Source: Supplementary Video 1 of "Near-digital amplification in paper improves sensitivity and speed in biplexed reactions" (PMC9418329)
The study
The authors run an isothermal DNA amplification test (iSDA, about 50 °C) in glass fibre pads holding freeze-dried reagents, and image the pads with a mobile phone. The target is the mecA gene of methicillin-resistant Staphylococcus aureus (MRSA). Each pad image can be divided into small blocks, and the brightest tenth averaged. No cells are filmed.

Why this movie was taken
It is an example run with purified DNA in the adjusted reagent mix. Top row, three pads: 100K IAC (100,000 copies of internal amplification control DNA only); 316 MRSA+100K IAC (316 copies of MRSA genomic DNA plus control DNA); true negative (neither DNA). A red fluorescent probe reports mecA product, a green one (6-FAM) control product. Below, a plot of differential fluorescence (red minus green, a.u.) against time, with curves coloured approximately like the labels (green, orange, blue) and error bars. Pads are nominally 3 × 15 mm; no scale bar. Images were taken every 30 s; the printed clock runs 0 to 45 min.

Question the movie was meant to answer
Does fluorescence change in each pad during heating, in which colour, when and where, and how do the curves compare?

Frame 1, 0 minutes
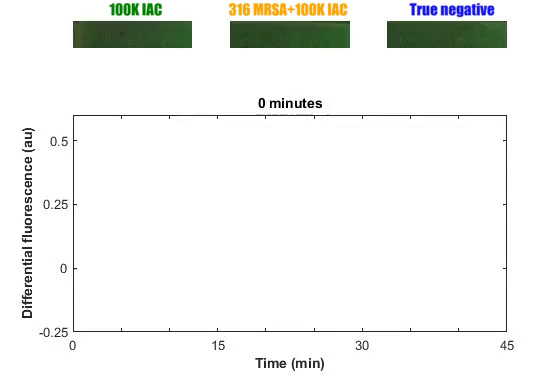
The system is a cell-free DNA-copying reaction held in the pores of glass fibre pads. In strand displacement amplification as known from other work, a nicking enzyme cuts one strand at a site built into the primers, and a strand-displacing polymerase extends from the nick and peels off the strand ahead. Each released strand can serve as template for the opposite primer, so product grows roughly exponentially at one temperature, with no thermal cycling. Here the mecA probe reports product from the MRSA resistance gene and the 6-FAM probe reports product from the control DNA. The control shows that the enzymes work even when no MRSA is present. The mixed pad tests whether 316 genome copies can be amplified and detected alongside a roughly 300-fold excess of control template. In a closely related MRSA test the control DNA is flanked by the target's own primer sites (PMC10132542), so the two templates probably compete for primers as well as enzymes. Differential fluorescence should rise if mecA product dominates and fall if control product does.

At 0 minutes no amplification is evident. All three pads are similarly dim, and the plot has no curves yet. The pad without template shows much the same faint glow, slightly stronger toward one end, so this is best read as background from unreacted probe, pad or uneven lighting rather than product.

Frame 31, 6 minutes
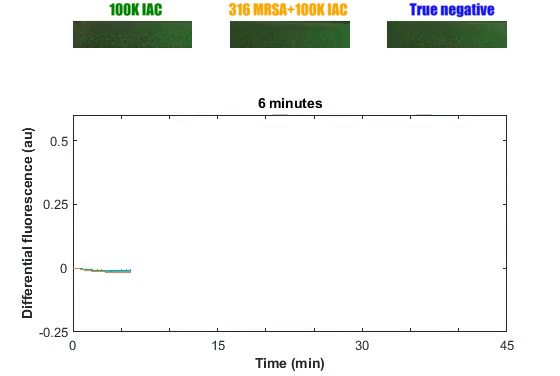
The reactions are still in their lag phase: after 6 minutes of heating, no pad has made enough product for either probe to report. The curves lie nearly on top of one another and slip together to about 0.01–0.02 below zero, mostly in the first 3 to 4 minutes, then flatten. The pads show why: the 6-FAM channel brightens by about 5% in all three, while the mecA channel hardly changes. Because the pad without DNA does the same, this cannot be control product; more likely the probes, pad or dried reagents shift their background as they warm and rehydrate.

Copying may already be under way unseen. Exponential amplification needs many doublings before product rivals the probe concentration, and the enzymes need time to dissolve and warm; a heater built for a related test took about 3 minutes to bring the liquid to working temperature (PMC10132542). Even 100,000 control copies have not yet separated their pad from the negative, so the 300-fold template difference is not yet readable.

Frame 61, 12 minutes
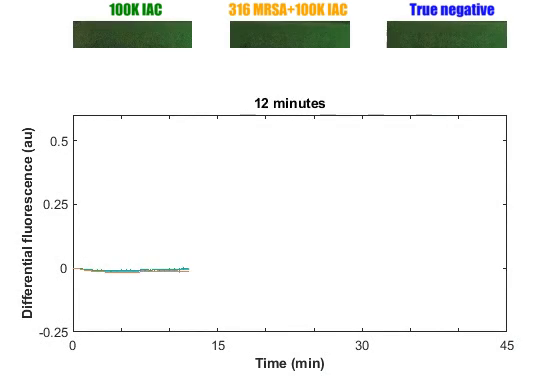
At 12 minutes the reactions are still in lag phase: neither mecA nor control product has reached a level the probes can report. All three pads stay as dim as before, with no local bright spot in the mixed pad. The curves creep back by only about 0.01, ending between zero and about 0.01 below it. The pad without DNA recovers in the same way, so this is probably slow settling of background as the wet pads equilibrate, not mecA product.

The mixed pad's curve now lies marginally lowest, but this is not convincing control product. The pad with the same control dose and no MRSA DNA shows no such fall, and the gap is close to the width of the plotted lines.

If templates are being copied, as is likely at this temperature, their product is still hidden beneath probe background. The silence therefore cannot yet distinguish slow amplification from failed amplification.

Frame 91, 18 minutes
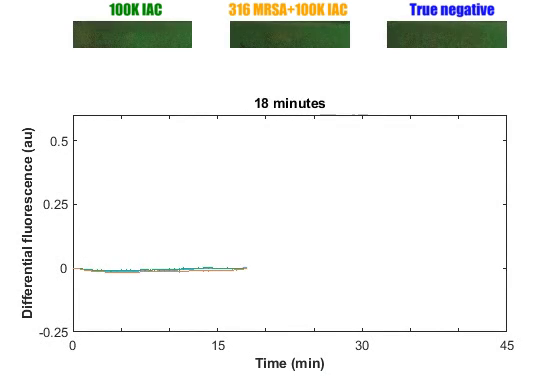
Both templates are just leaving lag phase, and their first product appears as local patches in the middle of the pads. In the control-only pad 6-FAM signal starts to rise mid-pad at about 16 minutes and is some 15% above its earlier level by 18. In the mixed pad the mecA-probe signal rises just short of mid-pad from about 17 to 18 minutes, by about 20%. The pad without DNA shows no 6-FAM rise and no patch, only a weak, broad warming of tint, so both patches are probably true product.

The curves lag behind the pads. The mixed curve stays about 0.01 below zero until roughly 17 minutes, then lifts to meet the others near zero by 18, a step no larger than earlier drift. The control-only curve has not moved at all. If the curves average only the brightest blocks, the background glow at one end of each pad probably still outshines the young patches.

A few hundred genomes copied in place could start in patches, but 100,000 control copies should be spread almost evenly. Their patchy start suggests that conditions favour the pad's middle. The mixed curve's recovery also weakens any reading of its earlier low position as control product.

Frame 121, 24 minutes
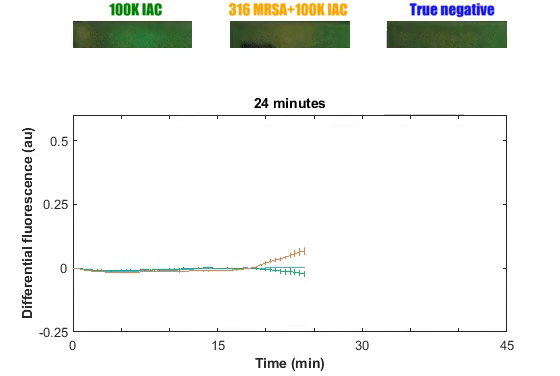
Both products are now readable in the curves as well as in the pads. From about 19 minutes the mixed pad's differential signal climbs to about 0.07, so mecA product outweighs control product there. The control-only pad falls to about −0.02, the direction expected for 6-FAM-reported control product. The pad without DNA stays flat near zero, so shared background drift cannot explain the split.

The mid-pad patches of 18 minutes have brightened and widened in both directions, and mecA product now covers about half of the mixed pad's length. That advance of roughly half a millimetre a minute is faster than short DNA would diffuse, so neighbouring zones are probably reaching readable product later on their own, or a copying front is travelling. From about 20 minutes a dark strip forms along one edge of the mixed pad, probably a bubble or poorly wetted fibre that holds little reaction.

The mixed curve rises almost steadily, perhaps because primers or enzymes already limit copying. MecA's lead despite 300-fold fewer starting copies suggests that its assay amplifies or reports more efficiently. The 6-FAM channel brightens in the mixed pad too, but without a mecA-only pad, control product cannot be separated from mecA-probe light reaching that channel.

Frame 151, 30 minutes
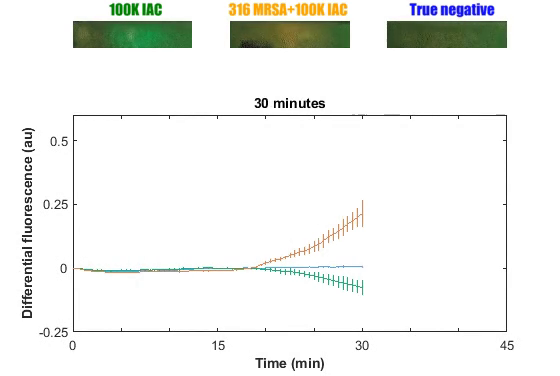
Both reactions are now producing product faster, and the two templates are clearly told apart. From about 25 minutes the mixed pad's rise roughly doubles in slope, taking its differential signal from 0.07 to about 0.21 as mecA product outweighs control product. The control-only pad falls faster too, to about −0.08. This acceleration weakens my suggestion that primers or enzymes were already limiting by 24 minutes.

Still, the mixed signal took 6 minutes to triple. Reaching readable product from 316 copies by 19 minutes probably needed doublings of about a minute or less, so copying may now be past its exponential phase, or probe binding or the staggered start along the pad may set the pace.

Product keeps building where it first appeared: 6-FAM brightens mid-pad in the control, and the mecA-probe tint deepens mid-pad in the mix. Weaker mecA signal has now reached both ends of the mixed pad, while the control pad's ends stay much dimmer than its middle. The widening error bars suggest uneven progress, probably between replicate pads. The template-free curve stays near zero. Its pad warms slowly and broadly in tint, but without the local patches that mark product in the others.

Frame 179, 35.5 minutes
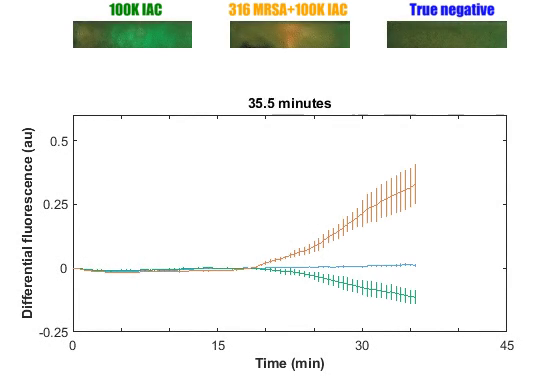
Both reactions are still adding product, and the mixed pad in view shows no sign of running short. Its curve climbs from about 0.21 to 0.33, but at roughly 0.02 per minute after 31 minutes, a little less than just before. In the pad itself the mecA-probe signal over the whole area rises as fast as before 30 minutes, and the brightest zone rises slightly faster. The milder slope therefore probably comes from other pads averaged into the curve. The control-only pad falls from about −0.08 to −0.11, at a slower pace, and its 6-FAM gain also eases by about 15%, so control copying may be approaching a limit in primers, enzyme activity or unreacted probe.

The mecA product now concentrates in a distinct band across the middle of the mixed pad, while the control pad's 6-FAM glow broadens from its first patch toward one end. At its opposite end the control pad turns faintly toward the mecA-probe colour although it holds no MRSA DNA. That glow grows little more than the negative pad's own drift, so it is probably background.

Wider error bars on the mixed curve show that mecA progress remains uneven. The template-free pad creeps only to about 0.01, within earlier drift, so there is still no convincing spurious product.

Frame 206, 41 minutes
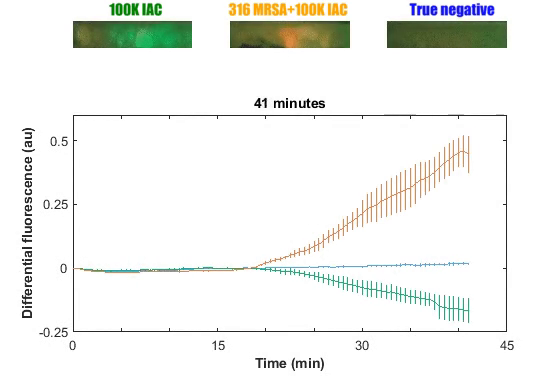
Both reactions are still making product, and mecA copying has not run out of resources: the mixed pad's signal climbs from about 0.33 to 0.45, gaining roughly 0.03 per minute between 37 and 40 minutes. The small dip at 41 minutes matches a sudden dimming along one side of the pad's mecA band within a single 30-second step. That is too quick for loss of product and more likely a bubble or shift of liquid, so it is no plateau.

MecA product brightens and widens in its original mid-pad band, with fainter patches toward one end. This suits continued local copying plus later-starting sites catching up.

The control-only signal creeps to −0.13, drops to about −0.15 at 38 minutes, then nearly levels near −0.165. At exactly that step a sharp-edged, rounded bright spot about 2 mm across appears near the middle of the control pad, and the curve's error bars widen. Copying cannot build such a spot in 30 seconds, so the drop is probably a bubble or other optical change in this one pad, not a burst of control product. The template-free pad reaches only about 0.02, still without a local product patch.

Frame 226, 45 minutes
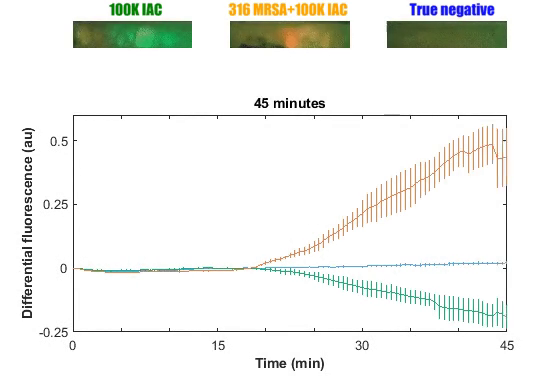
Copying is slowing in both template pads. The mixed signal rises only from about 0.45 to 0.485 by 43.5 minutes, about half the pace before 40, and the pad's mecA-probe gain falls to a similar fraction of its earlier rate. 6-FAM gain in the control-only pad drops to about a quarter. Primers, enzyme activity or unreacted probe are probably running low where product is dense.

The mixed curve then steps down to about 0.43 and stays there, yet the mixed pad in view does not dim at that step. Amplified DNA is unlikely to vanish within 30 seconds, and the error bars widen at the same moment, so another pad averaged into the curve, perhaps with a bubble or drying, probably lost signal. The control-only signal moves briefly toward zero, from −0.185 to −0.17, before returning to about −0.19, but the template-free curve and pad show no step, which argues against a change in the whole image. The step is therefore no evidence of lost product, and a true plateau remains unproven.

MecA product stays brightest in its mid-pad band and 6-FAM in its original zone. The template-free pad holds near 0.02, without a product patch. MRSA DNA is thus distinguished from about 20 minutes onward, although subtraction still hides how much control DNA was copied beside it.

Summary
This cell-free system copies DNA in porous glass fibre. As known from other work, an enzyme nicks one strand and a polymerase extends from the nick, displacing the old strand for further copying at constant temperature. Until about 18 minutes all three differential signals remained within about 0.02 of zero, sharing an early dip unrelated to template, but the pads already showed faint product mid-pad: 6-FAM from about 16 minutes in the control, mecA from about 17 to 18 in the mix.

From about 19 minutes mecA product outweighed control product in the mixed pad. Its signal reached 0.07 at 24 minutes and 0.33 at 35.5, peaked near 0.485 at 43.5, then stepped down to about 0.43. The mixed pad in view does not dim then, so the loss probably lies in another averaged pad and does not show a plateau; copying had, however, slowed in both template pads after about 41 minutes. Control product drove the control-only signal to about −0.02 at 24 minutes, −0.11 at 35.5 and −0.19 at 45, with a sudden drop at 38 that coincides with a bright, probably optical, spot. Both products began mid-pad and widened at roughly half a millimetre a minute. The template-free pad drifted only to about 0.02.

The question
Fluorescence changes with template. The mixed pad gains mecA-probe signal, strongest in a mid-pad band but reaching both ends; the control-only pad gains 6-FAM signal from mid-pad toward one end; the negative shows no product patch, only a slow, broad brightening, mostly in the mecA channel. The curves overlap at 12 minutes, separate from about 19, and are distinct at 24, 35.5 and 45 minutes, with mixed highest, negative near zero and control lowest. Error bars widen, but the mixed and control curves stay apart.

The movie answers when, where and in which colour clearly for this example. It only partly resolves amounts: the 6-FAM channel also brightens in the mixed pad, more than in the negative, but that could be control product or mecA-probe light, and one template dose cannot give a detection limit.

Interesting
1. Product starts mid-pad even with 100,000 control copies, too many for sparse templates to explain easily, and widens faster than short DNA should diffuse. The negative's slow glow is also strongest mid-pad. Uneven reagents, wetting or heat, or light collection, probably favour the middle, which weakens the idea of scattered founder genomes. Moderately sure. Test: map a tracer dye and temperature, and premix the reagents in liquid.

2. Control product becomes visible only about 2 minutes before mecA despite a roughly 300-fold dose difference, worth about eight doublings. MecA may copy or report more efficiently: in a related test with about 9,000 MRSA copies, target signal was also substantial by 20 minutes and control signal strong by about 25 (PMC10132542). Shared warming and rehydration may also set the onset. The timing is fairly sure; the cause is not. Test: run dilution series of each template alone and together, plotting each channel separately, with preheated pads.

3. The template-free signal creeps upward after 20 minutes because its mecA channel brightens by about half over the run. Its 6-FAM channel also brightens, so fading of 6-FAM does not explain the creep. One end of the control-only pad, which has no MRSA DNA either, shows a similar glow. Slow nonspecific probe signal or drying could cause it. Low confidence. Test: compare pads lacking polymerase and pads lacking each probe.

